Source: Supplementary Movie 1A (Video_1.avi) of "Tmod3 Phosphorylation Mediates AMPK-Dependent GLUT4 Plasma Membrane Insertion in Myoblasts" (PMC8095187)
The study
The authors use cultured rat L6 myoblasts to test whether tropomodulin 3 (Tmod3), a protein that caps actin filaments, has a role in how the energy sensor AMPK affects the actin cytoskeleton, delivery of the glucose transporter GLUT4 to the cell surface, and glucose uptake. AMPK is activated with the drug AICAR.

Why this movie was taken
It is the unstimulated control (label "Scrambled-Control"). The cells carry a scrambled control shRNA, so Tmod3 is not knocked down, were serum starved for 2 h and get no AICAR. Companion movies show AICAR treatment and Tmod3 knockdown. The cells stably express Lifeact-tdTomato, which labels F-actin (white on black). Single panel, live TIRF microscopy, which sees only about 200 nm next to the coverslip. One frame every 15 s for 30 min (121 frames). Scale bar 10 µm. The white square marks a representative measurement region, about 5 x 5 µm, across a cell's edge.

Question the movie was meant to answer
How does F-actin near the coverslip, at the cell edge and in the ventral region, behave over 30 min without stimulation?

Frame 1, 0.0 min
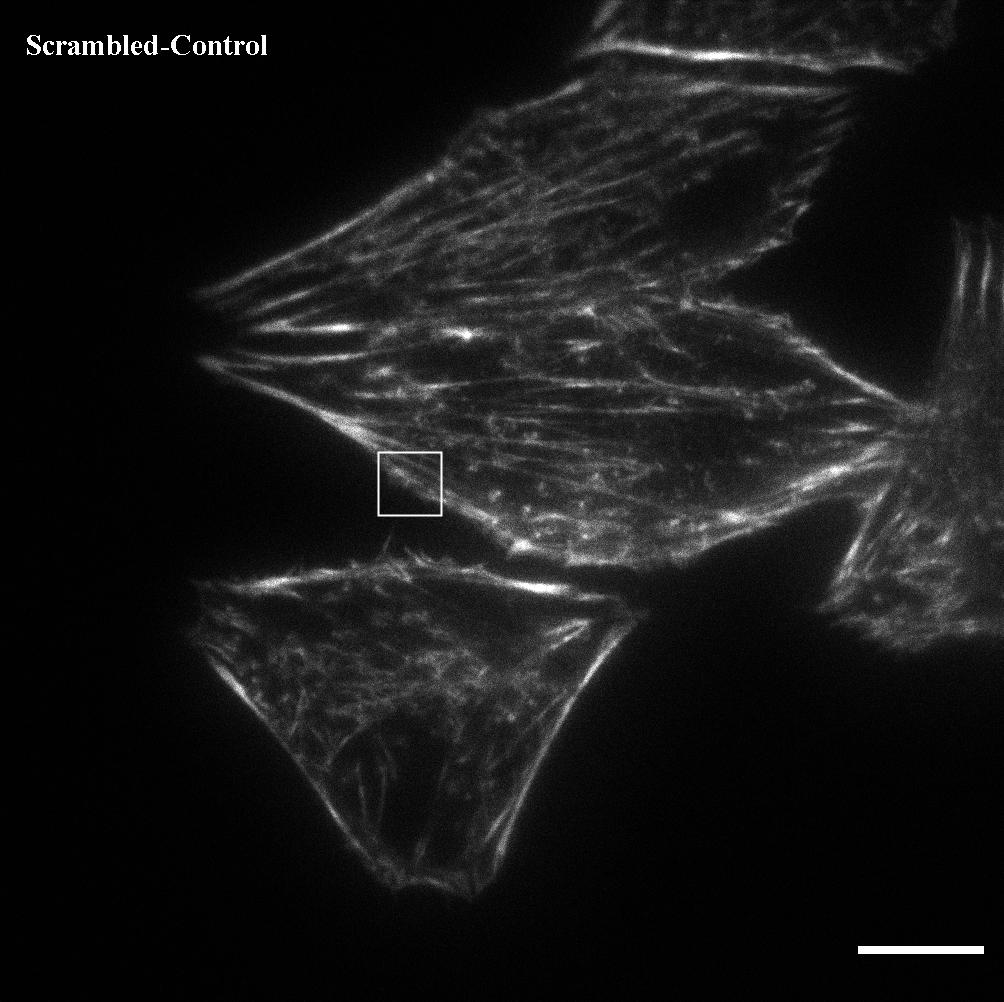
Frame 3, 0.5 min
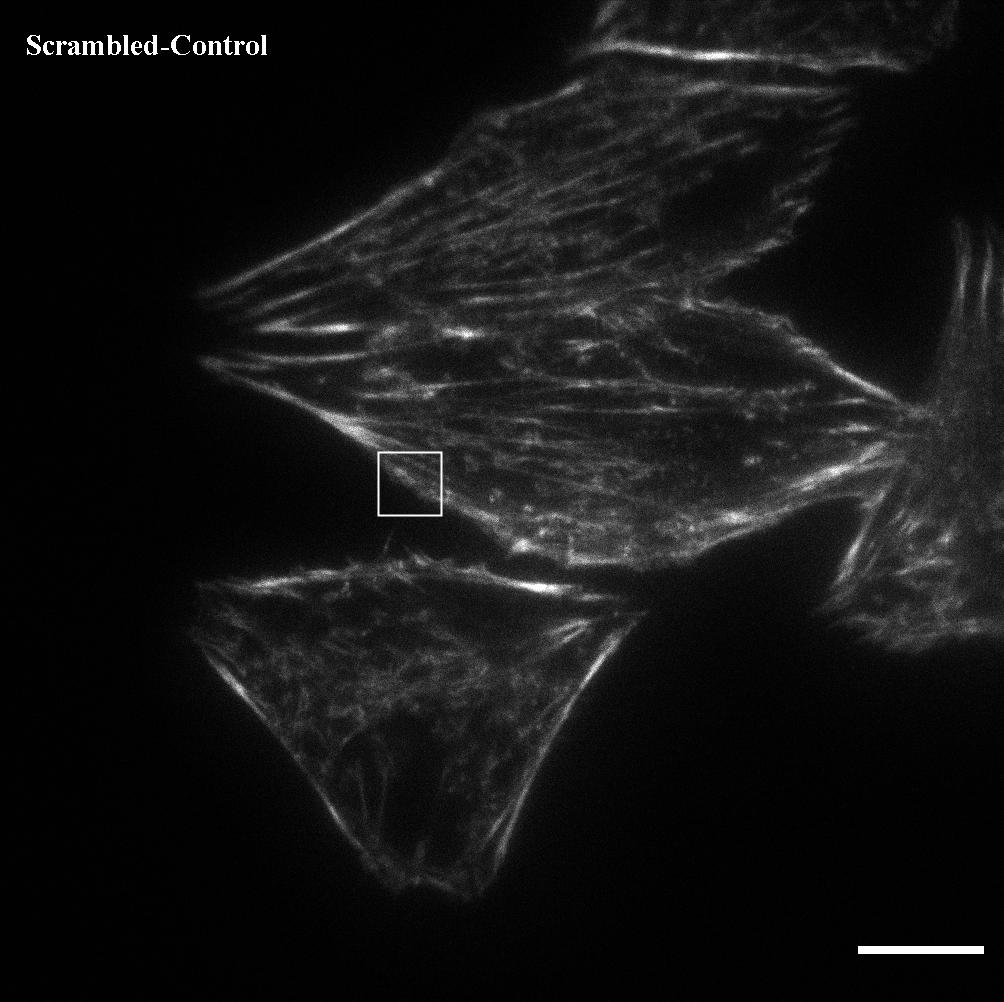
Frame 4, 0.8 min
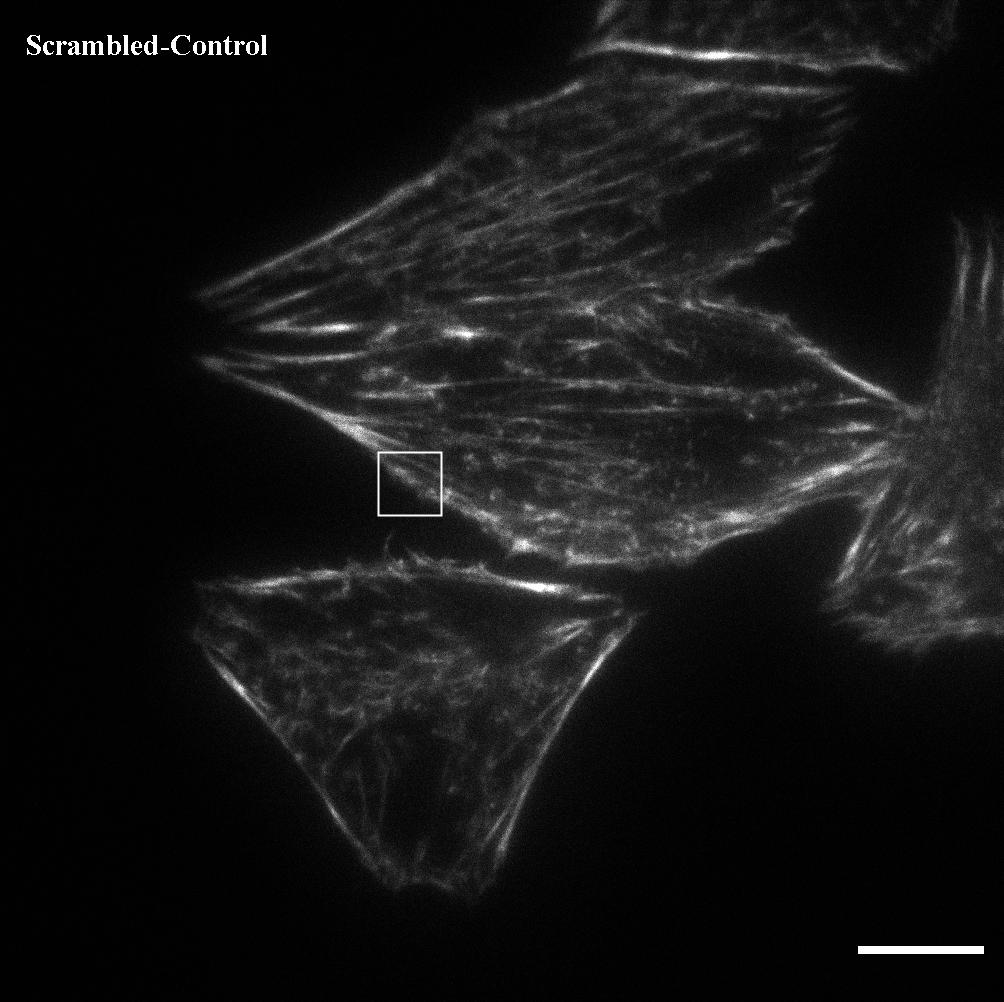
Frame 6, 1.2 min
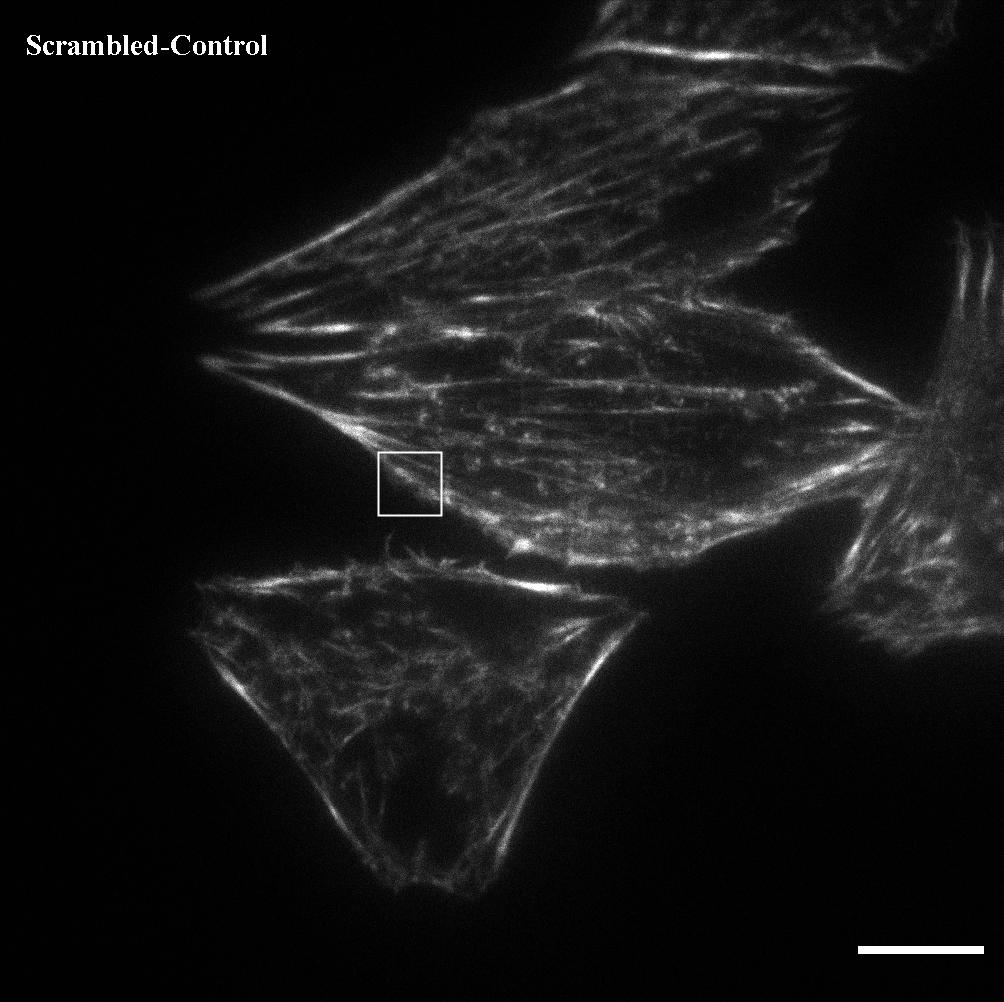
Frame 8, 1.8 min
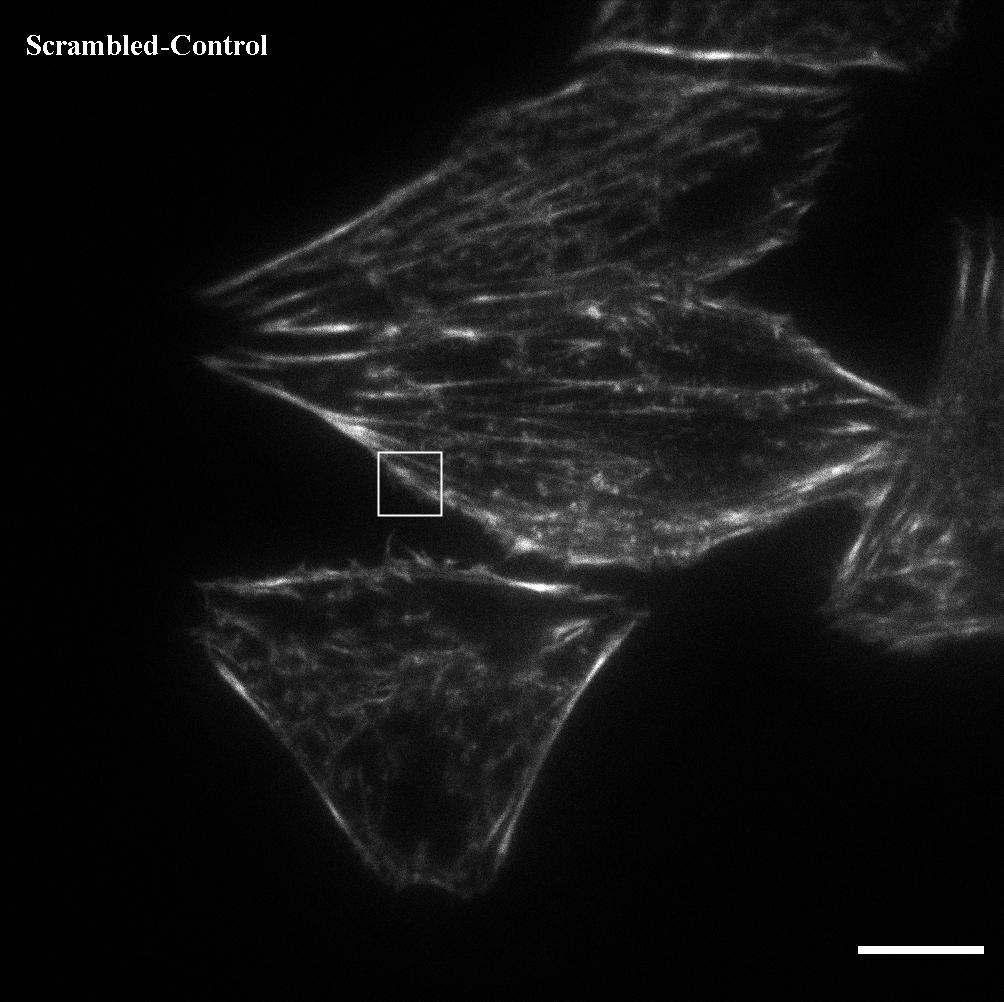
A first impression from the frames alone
A flexible projection is converted into a lasting corner of the cell. Seen: a thin projection bends and straightens in the first 2 min, becomes one side of a small closed outline by about 10-11 min, and by 15.2 min is a solid point flanked by smooth inward-curving arcs that last to the end. Known: arcs pinned at points are typical of tension between adhesions. Inference: one of several spikes on this edge was selected to become a load-bearing anchor, perhaps by maturing a tip adhesion. Why this spike and not its neighbours is unexplained.

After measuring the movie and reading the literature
Cell edge advances onto a lasting actin spike
In one resting muscle precursor cell, a thin actin spike stayed in place while the cell margin filled in around it, and the place of its tip became a lasting corner of the cell; whether the tip was glued down was not tested.

What is missing comes first: no adhesion or force marker was imaged, and this is one event in one cell, with no match in the five other movies opened. Adhesion, load and selection therefore remain untested.

The sequence itself is real. At the start, the upper edge of the triangular cell carries a bright actin bundle with several outward actin sites. One thin spike reaches 2-3 µm beyond it, bends during the first minute and straightens. It dims at 3-7 min, so could it vanish and be replaced? A ridge at its outer end is present in all 121 frames, never below nine times the local noise, whereas the same test on empty background never exceeds 3.9; it moves smoothly and broadens. The tip's own movement is within about 0.4 µm once the shared shift is considered.

What changes is the edge around it. The left part of the bundle falls to less than half its starting brightness relative to the neighbouring cell by 10 min and recovers only partly; the right part falls by about 40% and recovers fully. A dim sheet fills the space between the spike and its right-hand neighbour from about 7 min, after a brief thin link at 4 min, giving a closed outline by 11.5-12 min. All three bays measured then advance by 1.6-2 µm; three neighbouring sites advance less, 0.6-0.9 µm, so they are not strictly fixed. Inward-curving flanks appear at 13-16 min and actin brightens along them. At 20-22 min the arcs are smooth, with fitted radii near 12-13 µm.

The interpretation needs narrowing. Neighbouring sites do not disappear early: four stay brighter than the gaps beside them until 12.5 min, though at least one cannot be followed later. That the corner is simply the outermost point is an inference from one case. A bay fills between two steady points in one of five other movies, WT-Control, but both new corners followed elsewhere came from ruffles.

The source paper shows this field in Figure 5A but analyses averaged intensity there and in Supplementary Figure 5, and the passages read do not mention the event. In spreading fibroblasts the lamellipodium is already known to overrun filopodial adhesions, pause at their outer end and assemble circumferential fibres there (PMC4167701). What is left as new is one example with a lasting corner. The decisive experiment would image paxillin with Lifeact and ask whether tip adhesion or outward reach predicts which spikes become corners.

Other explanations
Rivals overlap, so the figures need not sum.
1. The spike disappears and an independent protrusion makes the corner: about 7%. For: dim and blurred at frames 24-29. Against: ridge in 121 of 121 frames, above all blank controls, with smooth x drift.
2. The cell retracts and leaves an attached point: about 5% as the main cause. Against: 3 of 3 bays move outward. The initial spike could itself be an old retraction fibre; it is present from frame 1.
3. The edge sinks into or lifts out of the TIRF field, so existing membrane becomes visible: about 12%, possibly contributing. For: the whole edge bundle dims and returns, and overall brightness fluctuates. Against: the Perfect Focus System was used, and the change survives normalisation to the neighbouring cell. An epifluorescence channel would settle it; there is none.
4. Drift, compression or the drawn square makes the point: under 2%. Shift is up to about 5 px, and the square's lower border lies above the tip.
5. Contact with the neighbouring spindle cell anchors the tip: about 5%, not excluded. A dark gap remains between them in the frames viewed.

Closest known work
PMC4167701 (opened by passages; Hu, Wehrle-Haller and Vogel 2014), the nearest. Same: filopodia attach, the lamellipodium advances over the shaft adhesion, pauses at its distal end, and circumferential actin fibres assemble with the adhesion; its introduction also says that weakly attached filopodia bend, move sideways and fuse with neighbours. Differs: spreading rat embryonic fibroblasts with beta3-integrin-EGFP; here a serum-starved L6 myoblast with Lifeact only. Left as new: a single example of the outcome, a lasting corner flanked by concave arcs after the earlier edge bundle faded; the mechanism is not new.
PMC8391736 (search abstract only): invaginated actin arcs in U2OS cells on patterned substrates, with a shape model of tension and elasticity. Same arc form; no spike origin in the abstract.
PMC3718327 (search abstract only): review of stress-fibre subtypes; background.
PMC4714978 (search abstract only): arcs fuse into contractile bundles that pull on adhesions; background, different arcs.

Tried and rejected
A connected-component tip tracker failed in some dim frames 13-29 and its noise column was contaminated by the drawn square; replaced with the band ridge test and blank controls. The edge contour right of x 470 fails because of neighbour-cell glow and was not used. Arc tracing in frames 111-121 slipped and was discarded. First drift estimates included the drawn square; repeated without it, although those regions contain moving cells. An earlier wording, that all neighbouring spikes persist as points on the new flanks, was withdrawn: a check does not allow x 420 to be followed after 15 min. Spike-to-corner conversion was looked for in other movies and not found.

